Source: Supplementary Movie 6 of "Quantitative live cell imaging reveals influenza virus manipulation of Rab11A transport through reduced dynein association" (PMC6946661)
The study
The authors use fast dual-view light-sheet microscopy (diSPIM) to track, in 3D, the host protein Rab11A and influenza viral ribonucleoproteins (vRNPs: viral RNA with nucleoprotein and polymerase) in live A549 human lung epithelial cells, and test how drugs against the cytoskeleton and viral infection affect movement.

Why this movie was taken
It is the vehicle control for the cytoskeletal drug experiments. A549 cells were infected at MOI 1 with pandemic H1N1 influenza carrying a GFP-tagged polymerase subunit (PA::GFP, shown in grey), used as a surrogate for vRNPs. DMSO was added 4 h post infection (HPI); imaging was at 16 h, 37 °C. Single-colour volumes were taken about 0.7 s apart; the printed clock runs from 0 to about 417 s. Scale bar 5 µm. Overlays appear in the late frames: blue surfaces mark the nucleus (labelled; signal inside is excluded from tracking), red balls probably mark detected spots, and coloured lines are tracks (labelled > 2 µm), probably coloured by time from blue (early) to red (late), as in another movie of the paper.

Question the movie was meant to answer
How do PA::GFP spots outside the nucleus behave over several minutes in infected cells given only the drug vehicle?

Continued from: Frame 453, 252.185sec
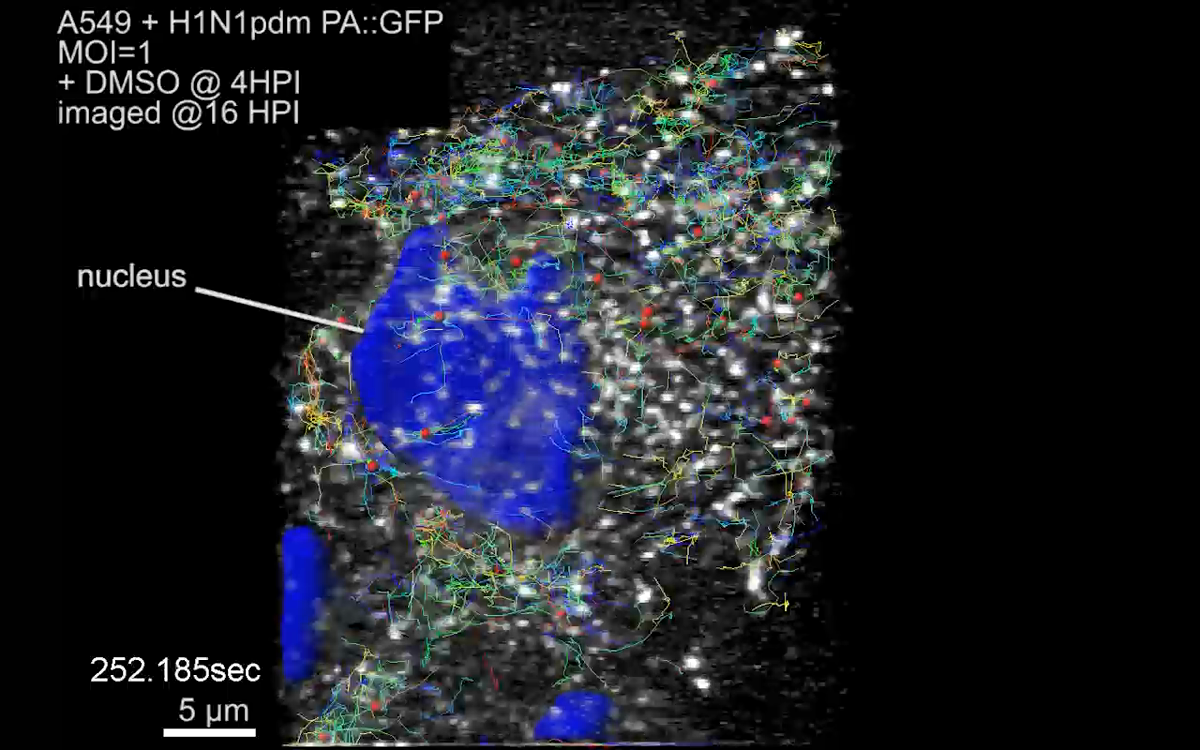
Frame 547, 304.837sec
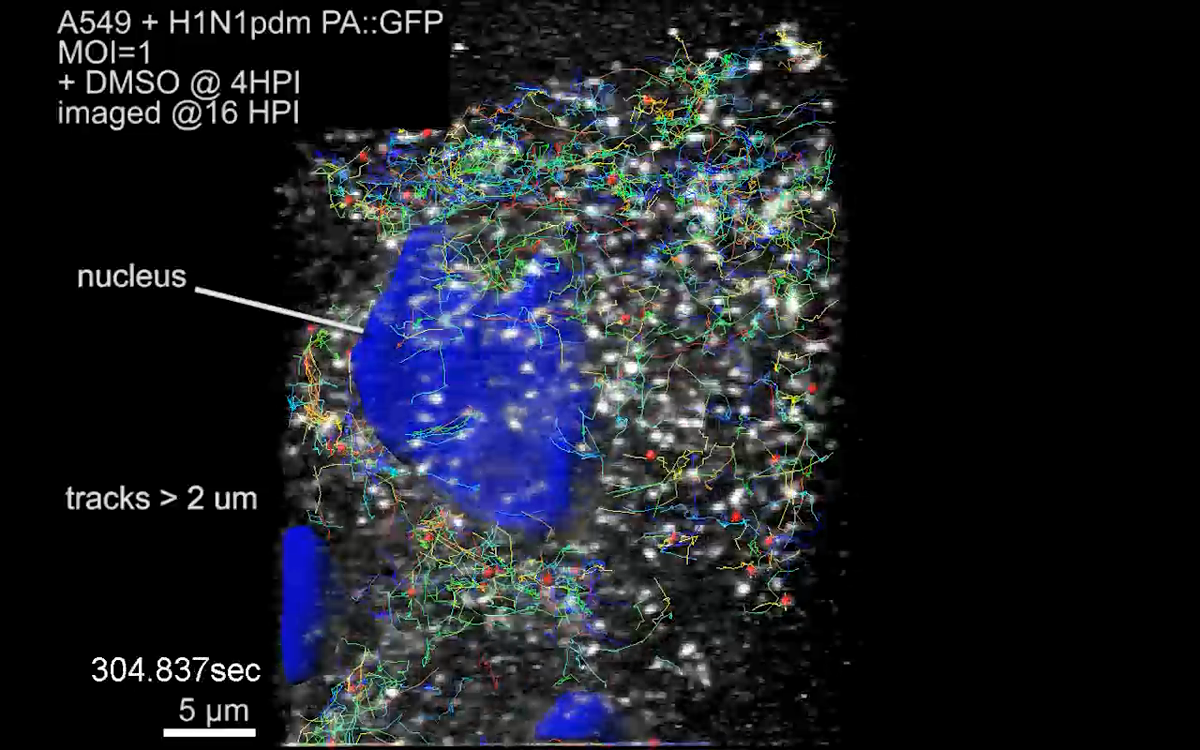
The infected cell confines even its longer-moving vRNP carriers largely to local territories. The label confirms that only tracks over 2 µm are drawn, so slower or briefly followed carriers are under-represented. The drawn paths have not grown over these 53 s while the puncta kept rearranging, as expected if the overlay covers the whole recording.

Several short paths run nearly parallel over the nucleus, and others follow its edge opposite the crowded flank. Carriers there may share microtubules, or thin cytoplasm may simply channel them. Up to three marked carriers gather in the notch early on and are gone by about 280 s, strengthening its reading as cytoplasm with mobile carriers.

The far-corner group persists. The rod near the lower periphery loses its lower end over about 265-285 s and rounds into one compact body, which drifts less than a micrometre or so while other marked carriers come and go beside it. In other work, influenza inclusions regain a rounded shape after fusing or splitting (PMC6456594), so a liquid-like body is possible, though nothing here tests that. No net outward shift is evident.

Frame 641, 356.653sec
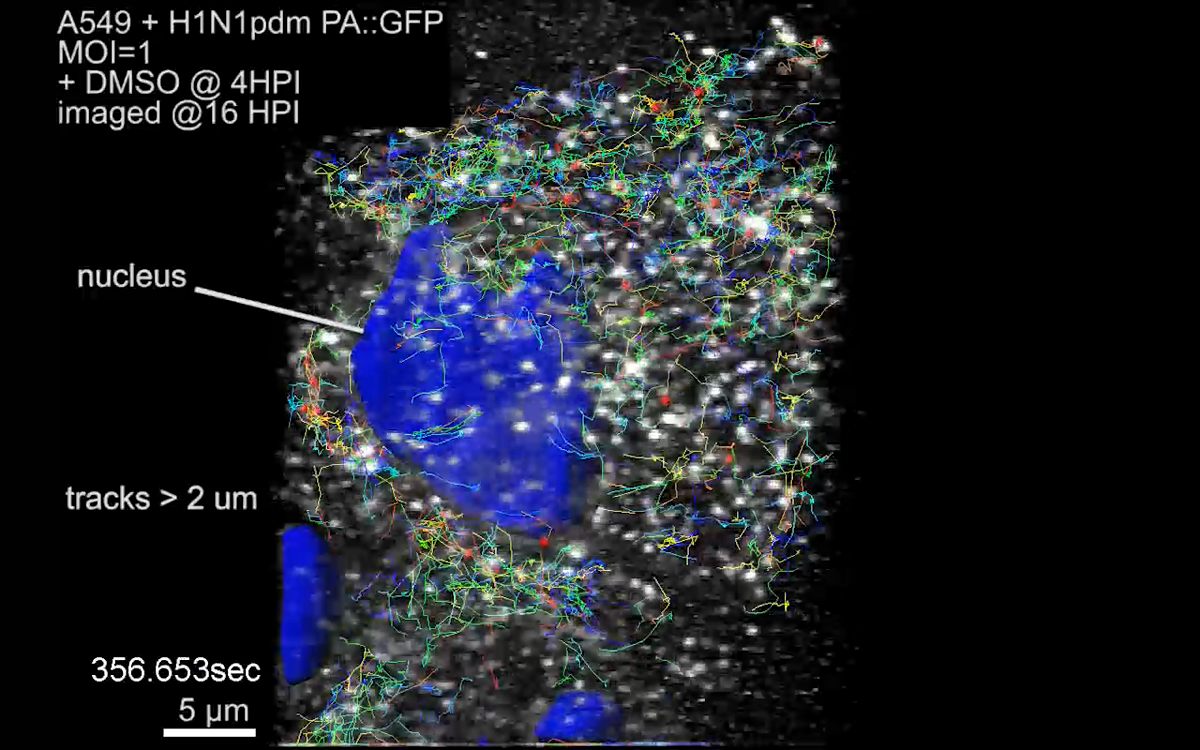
The infected cell gathers vRNP carriers again in the upper part of its outer cytoplasm, probably in or near the earlier favoured region. From about 330 s, loose bright PA::GFP there condenses, and by the end it is a compact patch about 1.5 µm across. The growth spans several views, so chance overlap in one instant is unlikely. Carriers are probably meeting on crowded endosomal membranes or where motor tracks converge; fusion and segment assembly are not resolved. At the lower periphery a rod forms again at about 327 s where the earlier one stood, parts into separate puncta, and dims by the end, so that site gathers carriers repeatedly.

Along the nuclear edge opposite the crowded flank, several marked carriers now occupy paths that were already drawn at 305 s, which supports the overlay summarising the whole recording. Only a couple of dozen carriers are marked among hundreds of puncta, so paths over 2 µm probably represent a minority, though missed links would lower that count. The nucleus and far-corner group stay put, and no net outward shift appears.

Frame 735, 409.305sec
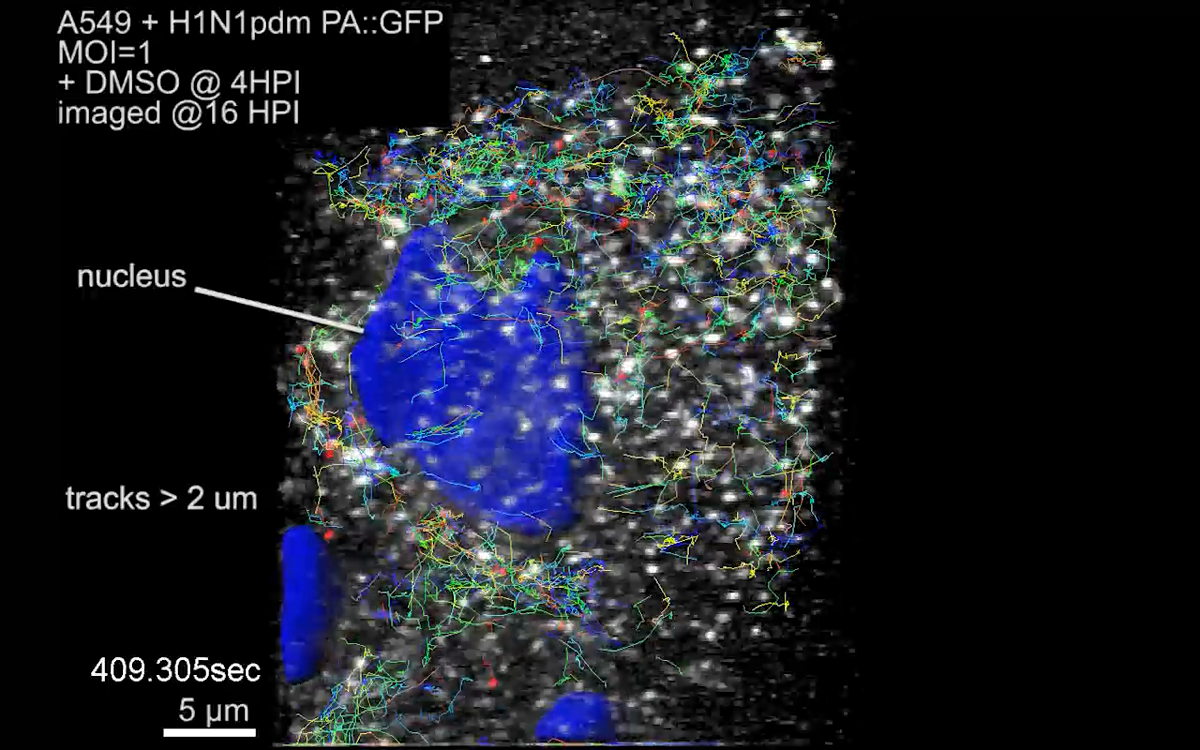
The infected cell sends one vRNP carrier inward in a short run while others nearby stay put, so directed and held behaviour coexist. A marked carrier in the outer cytoplasm first hovers within about half a micrometre for some 10 s. From about 390 s it runs along a fairly straight path toward the crowded nuclear flank, covering about 5.5 µm in 9 s, and its mark is lost before it reaches the nucleus. A pause followed by a run at about 0.6 µm/s is what a motor on a track would give, and inward travel suggests dynein on microtubules. Neither is labelled, and a linking error could join different carriers. Its path was drawn before the carrier travelled it, so the overlay does summarise the whole recording.

In contrast, another marked carrier nearby holds within about 0.3 µm from 391 to about 405 s, and one bright punctum beyond the notch stays within about a micrometre throughout, probably tethered or repeatedly replaced. The compact outer patch loosens within about 9 s. A compact body then stands about 1.5 µm away until about 404 s before stretching out; it is possibly the same gathering regrouped. The overall distribution still shows no net outward shift.

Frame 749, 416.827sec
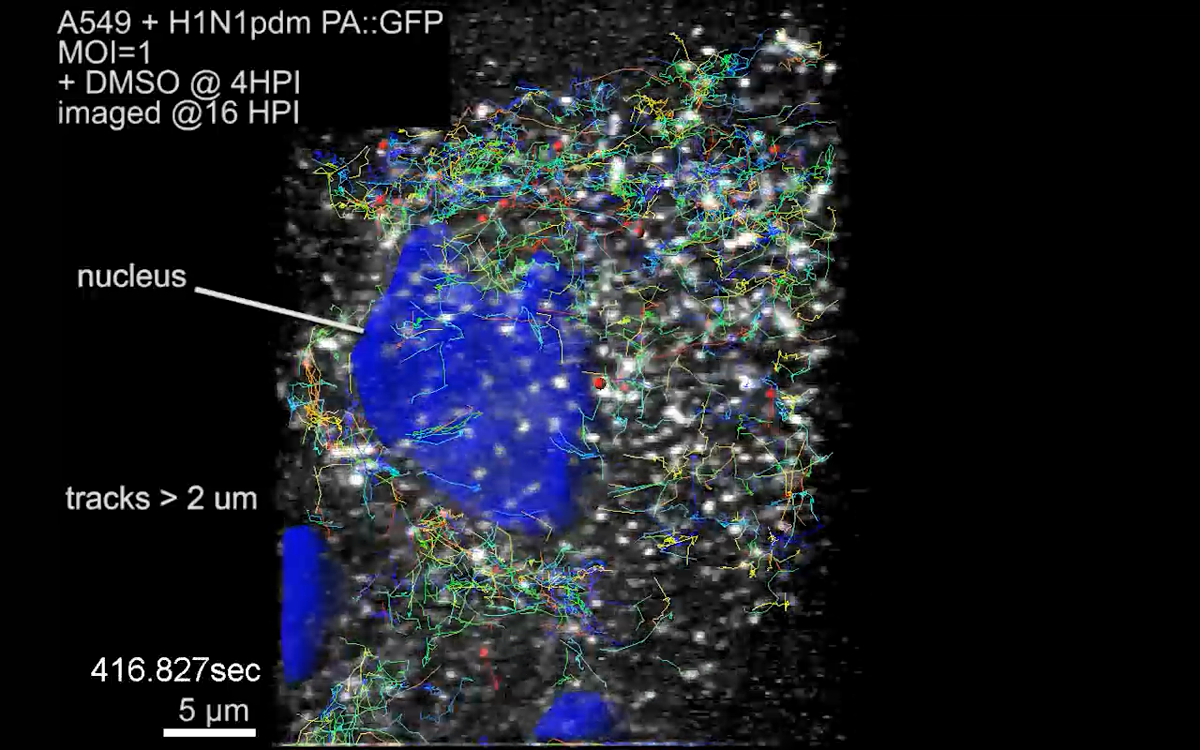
The cell ends the recording with its vRNP traffic still running in several directions and speeds at once. The carrier that ran inward is no longer marked. A different one becomes marked against the nuclear margin at about 411 s and stays within about 0.3 µm for the last 5 s or so, beside another marked carrier on the flank. Both fit the held behaviour of that region, perhaps on perinuclear endosomal membranes; nothing shows either entering the nucleus.

Near the periphery, another marked carrier runs roughly parallel to the cell edge, covering about 2 µm in a little over 3 s. That pace, about 0.6 µm/s, suggests a microtubule motor, if the link is correct. A third creeps upward through the lower cytoplasm at about 0.2 µm/s, while some marked near the notch barely move.

Across seven minutes, the PA::GFP distribution stays nearly steady, without net outward drift, while carriers rearrange fast in the outer cytoplasm and slowly beside the nucleus. Comparison with the cytoskeletal drugs is needed to show which movements depend on microtubules or actin.

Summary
Influenza vRNPs, reported here by PA::GFP, are made in the nucleus. From other work, they then travel through the cytoplasm on Rab11A-linked membranes. At 0 s this infected cell already held a smooth nuclear pool and hundreds of cytoplasmic puncta, so export was well established by 16 h. Over about 417 s their overall distribution stayed broadly steady, but the cell ran two regimes. In the first four minutes, only about a third of bright puncta in the outer cytoplasm toward the far corner still matched a position within 0.25 µm after 4.5 s, while about 70% did beside and over the nucleus.

The far-corner group persisted although its puncta were exchanged within about 9 s. Carriers also gathered into bodies that bent, parted and closed: a chain (8-15 s), a ring and arc (116-120 s), a rod near the lower periphery (from about 221 s, rounding up by 305 s) and a compact outer patch (from about 330 s, loosening and perhaps regrouping until about 404 s). Tracks shown from 252 s were mostly tangled, with a few smoother paths. One marked carrier hovered, then apparently ran about 5.5 µm inward (390-399 s). Motors, jostling and tethering probably all contribute.

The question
In the DMSO-treated cell, PA::GFP spots outside the nucleus stay dispersed for seven minutes, without lasting collapse or net outward drift. They exchange fast in the outer cytoplasm, where most long tracks lie, and slowly on the nuclear flank, which carries few. Occasional runs reach about 0.6 µm/s (390-399 s inward; 413-417 s along the cell edge). The movie answers the question partly. It gives no speed distribution or proportion of moving spots: only tracks over 2 µm are drawn, crowding may break or falsely join them, and the overlay shows the whole recording at once. In the companion nocodazole movie (Supplementary Movie 7), puncta hold their positions longer: about 40-50% match after 9 s in the peripheral cytoplasm, against about 25% here. This fits microtubules driving part of the fast exchange, but it is one cell per condition. No untreated cell shows that DMSO is harmless.

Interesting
1. A vRNP carrier pauses, then apparently runs inward from the outer cytoplasm (390-399 s). Carriers may therefore shuttle in both directions, perhaps by dynein, before reaching the membrane. My confidence is moderate, because a linking error could create the run. Sparse photoactivation of PA, labelled microtubules and acute dynein inhibition would test it.

2. Carriers repeatedly build bodies up to about 3 µm long that bend, part and close within seconds, most clearly the lower rod, which forms again at about 327 s. They could be liquid-like viral inclusions, which fuse and split in other work (PMC6456594), or strings of carriers on membranes. I am fairly sure the bodies are real, unsure whether they fuse. Two-colour labelling of different segments with Rab11A would help.

3. The crowded nuclear flank holds its puncta while the far corner exchanges them. Flank carriers may be tethered to perinuclear membranes, or may have left the microtubules, as recycling endosomes do when inclusions form (PMC10695400). The contrast in mobility is measured; the cause is a guess. Photobleaching recovery at both places, with microtubules and endoplasmic reticulum labelled, would test it.

